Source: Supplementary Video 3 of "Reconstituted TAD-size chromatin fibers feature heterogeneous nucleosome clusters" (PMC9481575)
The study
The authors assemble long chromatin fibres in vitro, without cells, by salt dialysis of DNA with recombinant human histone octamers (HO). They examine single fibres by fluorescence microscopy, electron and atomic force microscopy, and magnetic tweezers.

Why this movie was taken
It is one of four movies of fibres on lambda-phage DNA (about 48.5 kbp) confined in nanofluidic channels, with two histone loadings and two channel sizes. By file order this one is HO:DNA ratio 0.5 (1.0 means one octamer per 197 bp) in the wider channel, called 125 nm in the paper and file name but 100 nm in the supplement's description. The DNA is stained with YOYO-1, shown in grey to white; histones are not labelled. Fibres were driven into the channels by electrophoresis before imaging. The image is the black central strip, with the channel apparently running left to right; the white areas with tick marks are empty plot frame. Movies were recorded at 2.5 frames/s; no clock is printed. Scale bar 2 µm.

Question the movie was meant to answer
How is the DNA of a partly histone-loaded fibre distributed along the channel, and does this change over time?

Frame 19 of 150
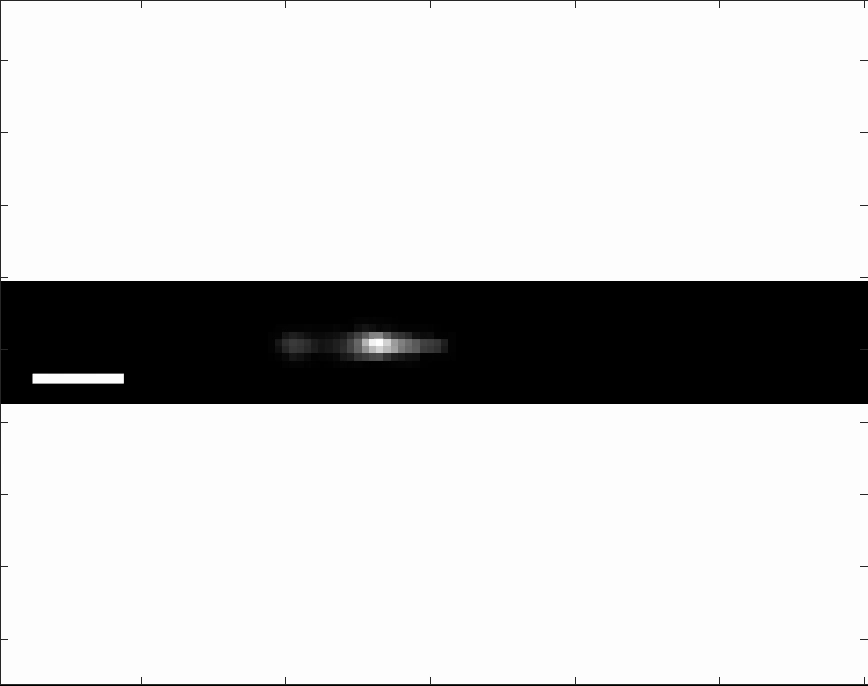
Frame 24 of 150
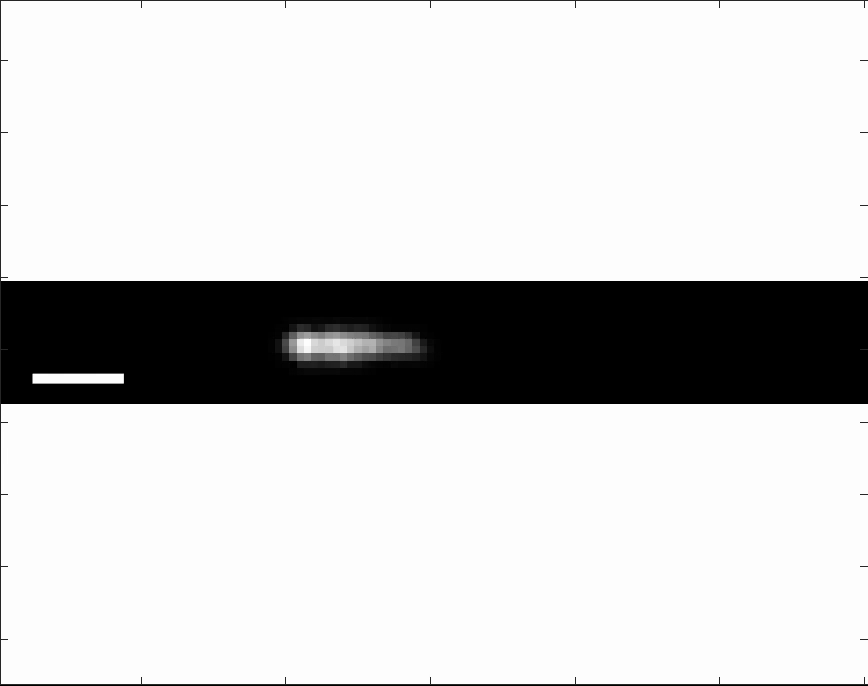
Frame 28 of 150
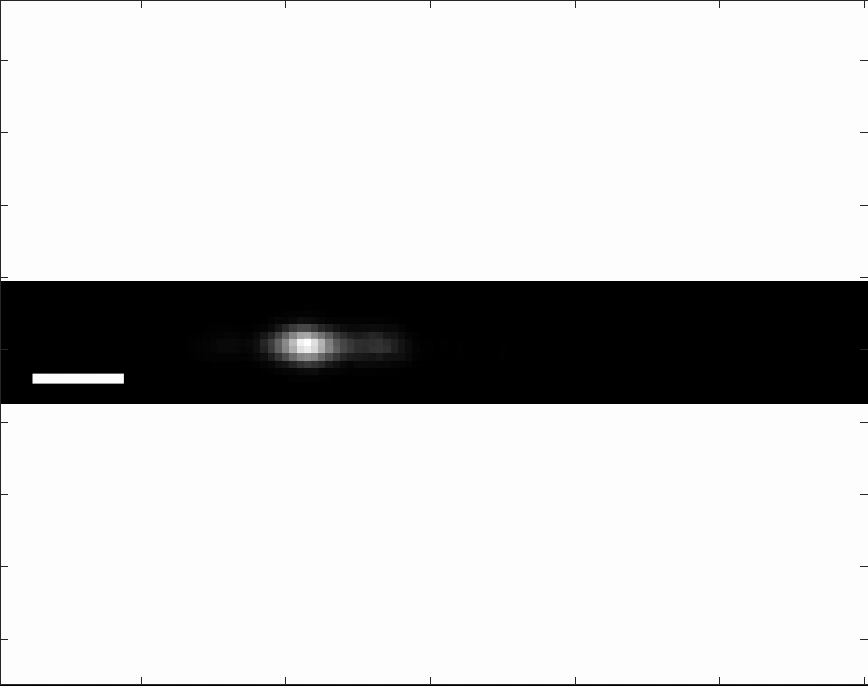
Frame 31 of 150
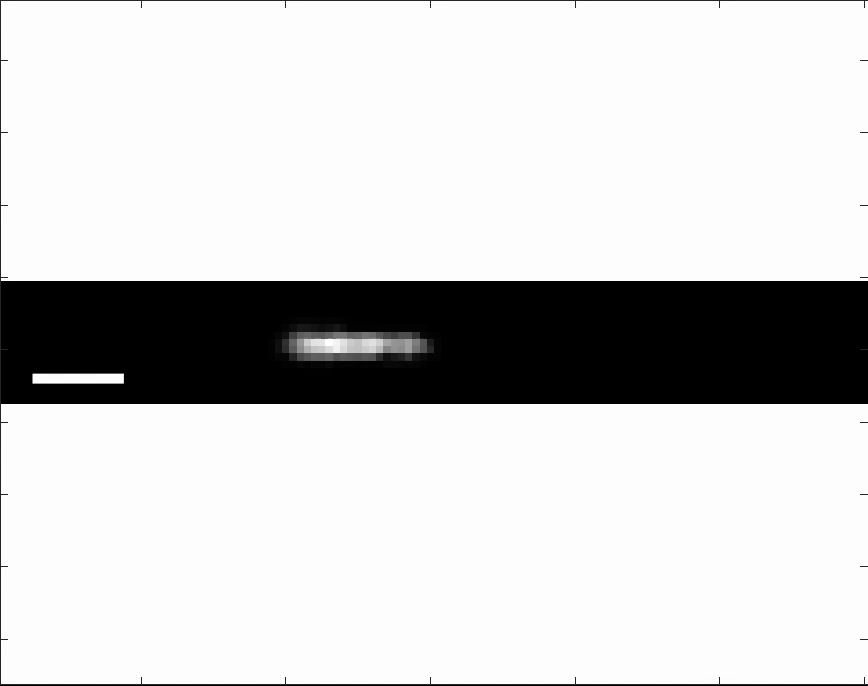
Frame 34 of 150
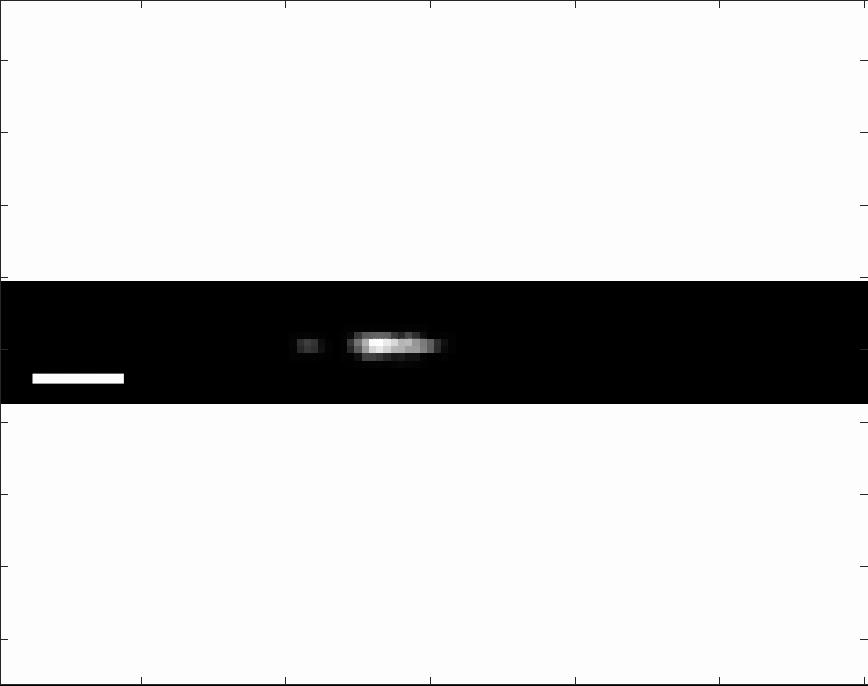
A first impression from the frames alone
The densest DNA itself seems to switch between two places about 0.8-0.9 µm apart, part of a wider set of recurring stations. Seen in frames (positions read by eye, roughly ±0.2 µm): the main focus sits at nearly one place in frames 19, 22, 33, 34, 37, 48, 63, 85, 91, 114 and 125, and about 0.8-0.9 µm farther from the patches in frames 44, 73, 74, 83, 110, 118, 123, 128 and 129. Both places hold maxima together in frames 110, 118 and 128. The inner patch recurs about 1.6 µm from the first focus place (frames 19, 33, 41, 85, 114, 125), and the outer patch about 2 µm beyond that (frames 59, 76, 77, 118, 125). The notes stress recurring patches; here the main focus appears to use the same kind of fixed places. Inference: DNA may be handed between channel traps or stuck nucleosome contacts, which differs from a focus diffusing freely on a fibre. Intermediate positions do occur (frames 50-55, 88-89, 103), so discreteness is not proven.

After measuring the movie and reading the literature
Packed DNA revisits preferred spots in a nanochannel
In one histone-loaded DNA fibre in a very narrow channel, the densest clump was near one of two spots 0.85 micrometres apart in most frames, but the record is too short to rule out a clump simply wandering inside a bounded stretch.

A lambda-DNA fibre carrying about half its full load of histones lies in a channel roughly 125 nm wide. The reader proposed that its densest part switches between two fixed places. First, what speaks against this. When I simulated a single lump wandering between two walls, it agreed with itself between halves of the record as well as the real focus does (p 0.28-0.54). The gap between the two places was unusual in two of four simulated settings and borderline in the others (p 0.004-0.085). Clean discrete hopping is therefore not shown.

The positions the reader saw are nonetheless there. Over 113 frames the focus fell within 8.1-8.4 µm 42 times, within 8.9-9.3 µm 32 times, and between 8.4 and 8.7 µm only 9 times. The two peaks are about 0.85 µm apart. Ten of fifteen changes took a single frame interval; others glided, as in frames 91-97. Separate maxima at both places appear in 8 frames, in four runs, all late. A fainter patch returned near 6.7 µm in 49 frames and another near 4.8 µm in 15.

The inner patch and the focus do not move together in the 44 frames that contain both. So the bright places are not rigidly joined, but slack DNA between clusters would allow that as well as channel traps would. The motion is confined: it saturates within a few seconds, and the right edge lies near 9.3 µm in 86 of 131 frames, though not in the other 45. The body later reaches 12 µm and comes back; whether it then reuses the old places is ambiguous.

Each frame is separately rescaled with the background blackened, so intensities cannot be compared and faint patches may appear or vanish for display reasons. A fixed optical pattern cannot explain the deep dips, because a broad body crosses the same spot without one. A spot at 11.4 µm lies off axis and may be debris.

In three of three other movies the focus also revisits particular positions, but I ran no confined-walk comparison there, and there is no bare-DNA control.

My reading, about 40%, is that the fibre is transiently held and slack DNA collects at favoured places. Fixed clusters on a stalled fibre, and a lump wandering in a bounded stretch, are each about 25%. The mechanism is untested. The paper reports blobs associating and dissociating, states that no significant sticking was seen, and in Fig. 1D shows only stills. The nearest paper opened found stepwise extensions in bare confined DNA. What remains new is small: a preference for certain places in one fibre.

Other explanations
1) Nucleosome clusters at fixed contour positions on a fibre that hardly translates (about 25%). For: clusters are the paper's own account; movie 1 looks like a chain of stable blobs; 4 runs of coexisting maxima. Against: inner patch and focus do not move together, though slack linkers would also allow that.
2) One lump diffusing in a bounded stretch, with B next to its right-hand limit (about 25%). For: glides, MSD plateau, split-half p 0.28-0.54 and middle depletion p up to 0.085. Against: middle depletion p=0.004 in one setting; dips to 0.19-0.30 in 4 of the 8 double frames; patches need a second ingredient.
3) Fixed optical pattern or display scaling (about 5%). Every frame is rescaled to 252-255 with background zero, and spot width follows displayed total (r=0.81), so the appearance of faint patches is unreliable. But the broad body of frames 10-18 crosses 8.3-9.1 µm with no dip at 8.66, so a fixed gain pattern cannot make deep dips.
4) Loose fragments or debris (about 5% for the main places). The 11.41 µm spot is about 0.1 µm off axis with little motion and may be one; the rest are on axis. YOYO photocleavage is established knowledge, untested here.

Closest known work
Nearest opened: PMC3057976. DNA in 60-100 nm channels has internal segments with multi-peaked extension distributions, in multiples of 400-500 nm, read as folds. Same: preferred discrete lengths on confined DNA; 0.85 µm is about two such steps (possibly coincidence). Differs: bare DNA, distances along the molecule. Left as new: only that the densest part of one partly histone-loaded fibre revisits particular places in the channel.
PMC5904144 (opened): knots are persistent bright localized features; bare, compressed DNA.
PMC7076939 (opened): MeCP2 loops and compacts DNA in passivated channels; protein sticking is a recognised hazard; no stations in passages read.
PMC3799460 (opened): YOYO heterogeneity; passages read do not treat fixed positions.
PMC4417175 (abstract only): Hfq compacts DNA in channels.
Not found: the T4 chromatin nanochannel study (ref. 27), the likeliest prior description. DNA hopping between nanopits is recalled from memory only; searches 24 and 34 did not find it.

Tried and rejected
Split-half correlation (0.80 for all maxima; 0.74-0.84 focus only) as proof of stations: withdrawn, since a confined walk matches it. Track-shift test (obs/null 1.2-1.6, p<0.01 in all four movies): down-weighted, since confined walks also give ratios up to 1.25 (95th percentile; focus 1.36). AR(1) null (0 of 400): too weak, because it has no walls. A constant right edge over 131 frames: narrowed to 86 of 131. Pixel locking: no single-pixel comb, mild unevenness. Fixed gain pattern: rejected for deep dips. Station-light correlations: constrained by normalization, not used. Drift within stations A and B about 0.0003 µm/frame: negligible. Not possible: bare-DNA control, channel-width map, raw intensities.

